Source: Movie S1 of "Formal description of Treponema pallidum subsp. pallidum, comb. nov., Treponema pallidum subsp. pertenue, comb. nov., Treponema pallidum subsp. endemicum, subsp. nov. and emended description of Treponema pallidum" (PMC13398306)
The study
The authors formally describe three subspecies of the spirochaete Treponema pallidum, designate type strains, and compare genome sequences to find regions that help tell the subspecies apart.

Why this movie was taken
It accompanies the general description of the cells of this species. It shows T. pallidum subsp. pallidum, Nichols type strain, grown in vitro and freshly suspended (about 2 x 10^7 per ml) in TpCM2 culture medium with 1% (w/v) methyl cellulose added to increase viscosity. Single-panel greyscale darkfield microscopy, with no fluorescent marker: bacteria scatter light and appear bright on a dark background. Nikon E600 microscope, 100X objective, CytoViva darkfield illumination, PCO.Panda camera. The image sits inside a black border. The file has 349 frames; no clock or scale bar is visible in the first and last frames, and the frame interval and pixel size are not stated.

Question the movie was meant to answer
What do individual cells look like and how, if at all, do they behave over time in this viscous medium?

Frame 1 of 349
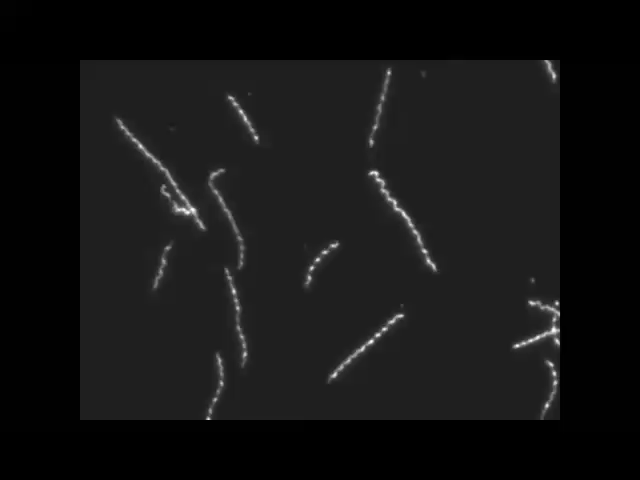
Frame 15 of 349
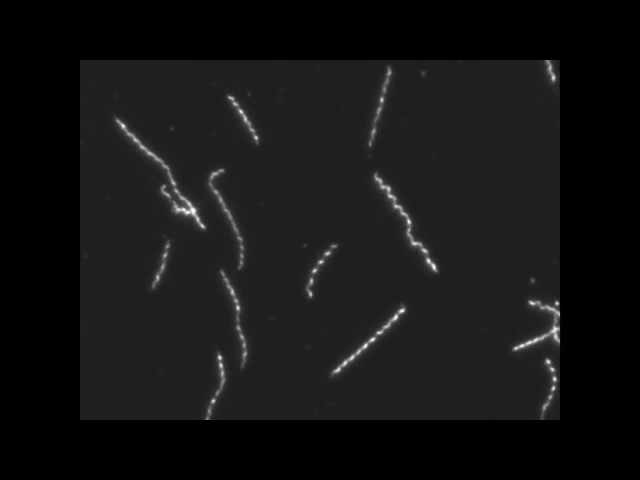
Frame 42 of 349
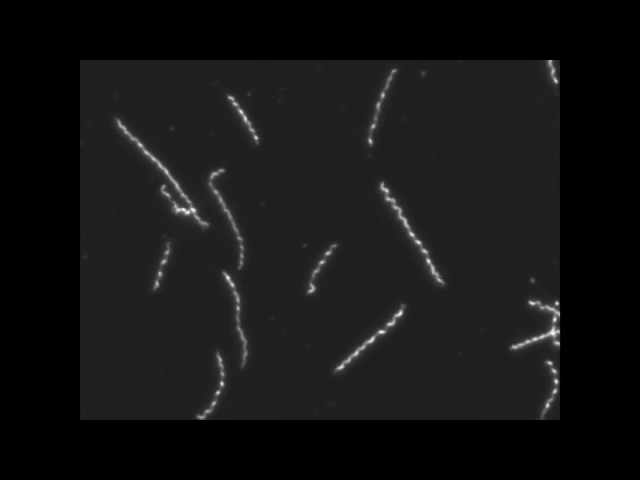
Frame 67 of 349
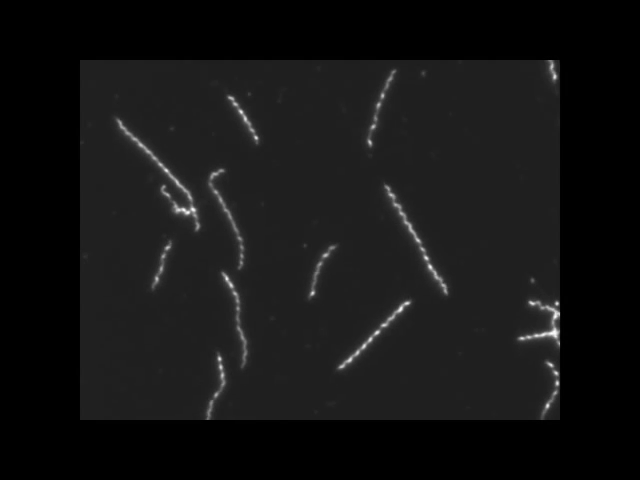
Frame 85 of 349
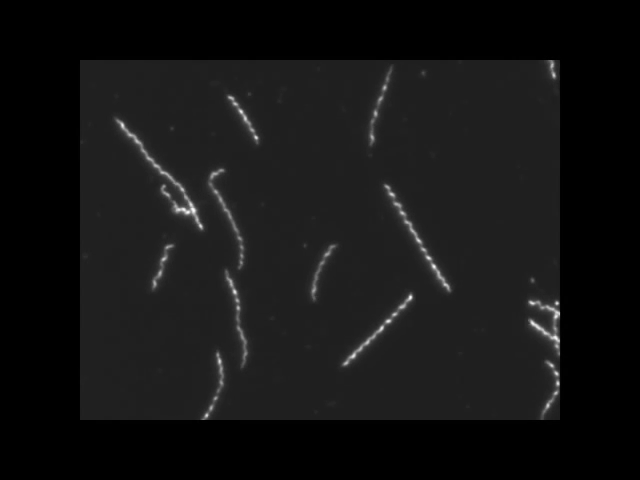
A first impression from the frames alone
Many active cells have one fixed end and one working end. Seen: the uppermost cell keeps its lower end fixed while its upper end hooks and swings; the long cell beside the folded one keeps its upper end fixed until about 339; the cell below the hooked one keeps its lower end fixed; the lowest cell keeps its visible upper tip fixed until about 341, though its far end is out of view; the short curved cell keeps its upper end nearly fixed. The notes describe these separately. Together they suggest that attachment or drive is often polar. Established knowledge: T. pallidum can attach to host cells by its ends. Inference: pole-biased sticking to glass could explain why torque becomes bending and pivoting rather than travel, and why only two cells in the middle show clear runs. An end at rest because its motors are off, or deeper in the gel, would look alike.

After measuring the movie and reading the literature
Some syphilis bacteria spin with one end held
In this single film of syphilis bacteria in thick medium, three of six cells that looked fixed at one place keep one tip nearly still while the other end moves, and those still tips keep spinning, so they are held in place rather than switched off; what holds them is not known.

What would decide the cause cannot be done here: there is one field, no depth, no treated glass and no label. The test of polar bias that could be run came out against it: a single pivot placed at random along each rod explains the four measurable end ratios (p=0.28).

The observation itself is partly right. In 4 of the 5 named cells the two ends differ in wander by 2.7 to 14 times; the fifth has an end out of view. The left short cell (1.5) and two travelling cells (0.88, 0.76) are much closer to symmetric. Drift and repeats are excluded and an immobile cell gives a floor of 0.14-0.18 px. Of six still-looking cells, three are stillest at a tip, two of them as clean pivots. One is still along half its body and one mid-way along its visible part. The sixth, at the edge, was not profiled this way.

What the first reader could not see is that still does not mean idle. Helical waves reach the last turn of all three still tips, with brightness changing 0.20-0.48 per frame against 0.017 in the immobile cell. The uppermost cell's held tip stays at the static-cell level while its body spins steadily. I infer a hold that permits spinning (0.6). The lower half of the cell below the hooked one is the exception and rarely turns. Whether glass, debris or gel does the holding is untested. A fixed pole is not needed to prevent travel: the left short cell spins either way and only shifts about 7 px. Contortion has no consistent relation to spin rate, so torque becoming bending is not supported.

I also asked whether the held end is the trailing end. The wave runs toward it in every active block of three of six cells, in 10 of 13 blocks of the long cell, 7 of 10 of the cell below the hooked one, and 4 of 8 of the edge cell. Counterevidence is substantial: one of the three is not tip-held, two never reverse, and in the uppermost and short curved cells the held tip does not move when spinning stops. Only the long cell shows a clear shift with reversal. I give this rule 0.15.

The source paper mentions only rotation, flexion and reversal. Single-pole attachment of T. pallidum is published on host cells, and rotation while bound on platelets. What remains is a small cell-free case of a known behaviour.

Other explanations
1. Motors off at the fixed end. Against: waves reach the still tip in 3 of 3 tip-held cells and the visible tip of the lowest. For: the lower half of the cell below the hooked one rarely turns. Motor state itself is untested. About 0.1 as general cause.
2. Holds placed anywhere along the body. For: p=0.28 against the random-pivot null, half-body and mid-body stillness in 2 of 6. Against: two clean tip pivots. About 0.4 as population rule.
3. Gel caging. For: the left short cell spins either way without net travel, shifting about 7 px between two positions, and one runner spins without advancing in frames 61-105. So a fixed pole is not needed to stop travel. Against: tip SD at the static-cell level is tighter than caging needs. About 0.4 as contributor.
4. Taut tail tether, held only while the cell pulls. For: long cell's tip lies 2.5 px outward in the 25 frames with wave away from it, against -0.27 with wave toward it. Against: uppermost and short curved tips do not shift in pauses and never reverse, so direction dependence is untested there. About 0.15.
5. Pinning turns torque into bending. Contortion vs spin rate: rho -0.52 (left short, not one-end pinned), -0.37 (uppermost), +0.21 (lowest), 0.01 and 0.03 (short curved, long). No consistent support.
6. Drift or splice artefact: rejected.

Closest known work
Nearest: PMC13720188 (opened, passages). T. pallidum on human and rabbit cells shows stable single-polar attachment with the opposite pole free. Same: one pole held, other free. Differs: host cells present. Left as new here: the same look without host cells in methyl cellulose, with the held tip seen to rotate.
PMC6338379 (opened, passages): tip attachment to platelets, with dynamic rotation while bound; cites 90% of cells adhering to rabbit epithelium by one or both tips. Differs: platelets. This makes rotation of a bound cell known too.
PMC7434897 (opened, passages): Leptospira with one end in agar reverse more often. Differs: genus, gel border. It cites Charon 1984 on tethered Leptospira, which I did not open and which may already describe rotation of tethered cells.
PMC7921401 (opened, passages): mentions Borrelia wriggling and lunging states ascribed to binding. PMC5318424 (opened, passages): Borrelia tethering by a tip to vessel walls. PMC7419657 (opened, passages): Leptospira adhesion and crawling. PMC7225975 (opened, passages): review of polar motor coordination. PMC3286914 could not be opened.

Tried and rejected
Ratios as proof of polar attachment: fails (p=0.28). Idle fixed end: rejected for the 3 tip-held cells as regards rotation. Bending from pinning: no consistent relation. Stretch under pull: none clear (78.7 slow vs 78.5 px fast; 56.2 vs 56.8). Drive-dependent tip position: seen in the long cell only; no shift in pauses in the uppermost and short curved cells. Correlation of wave toward the still end with outward tip velocity is -0.39 (long), -0.35 (lowest), -0.20 (below hooked), -0.10 (uppermost), 0.04 (short curved): weak and mixed. Late tip advances: long cell's coincides with a reversed wave; the lowest cell was almost paused; the edge cell advanced after frame 317 with the reversed wave but its earlier jump (frames 117-128) came with a wave of -0.05 to -0.08 and reached the segmentation limit, so it cannot be used. The earlier version of this report led with the trailing-end idea; counts do not carry it. Wave correlations between body thirds were low and noisy; no claim about separate motors. Upper-tip data of the cell below the hooked one after frame 212 were dropped because it touches its neighbour.

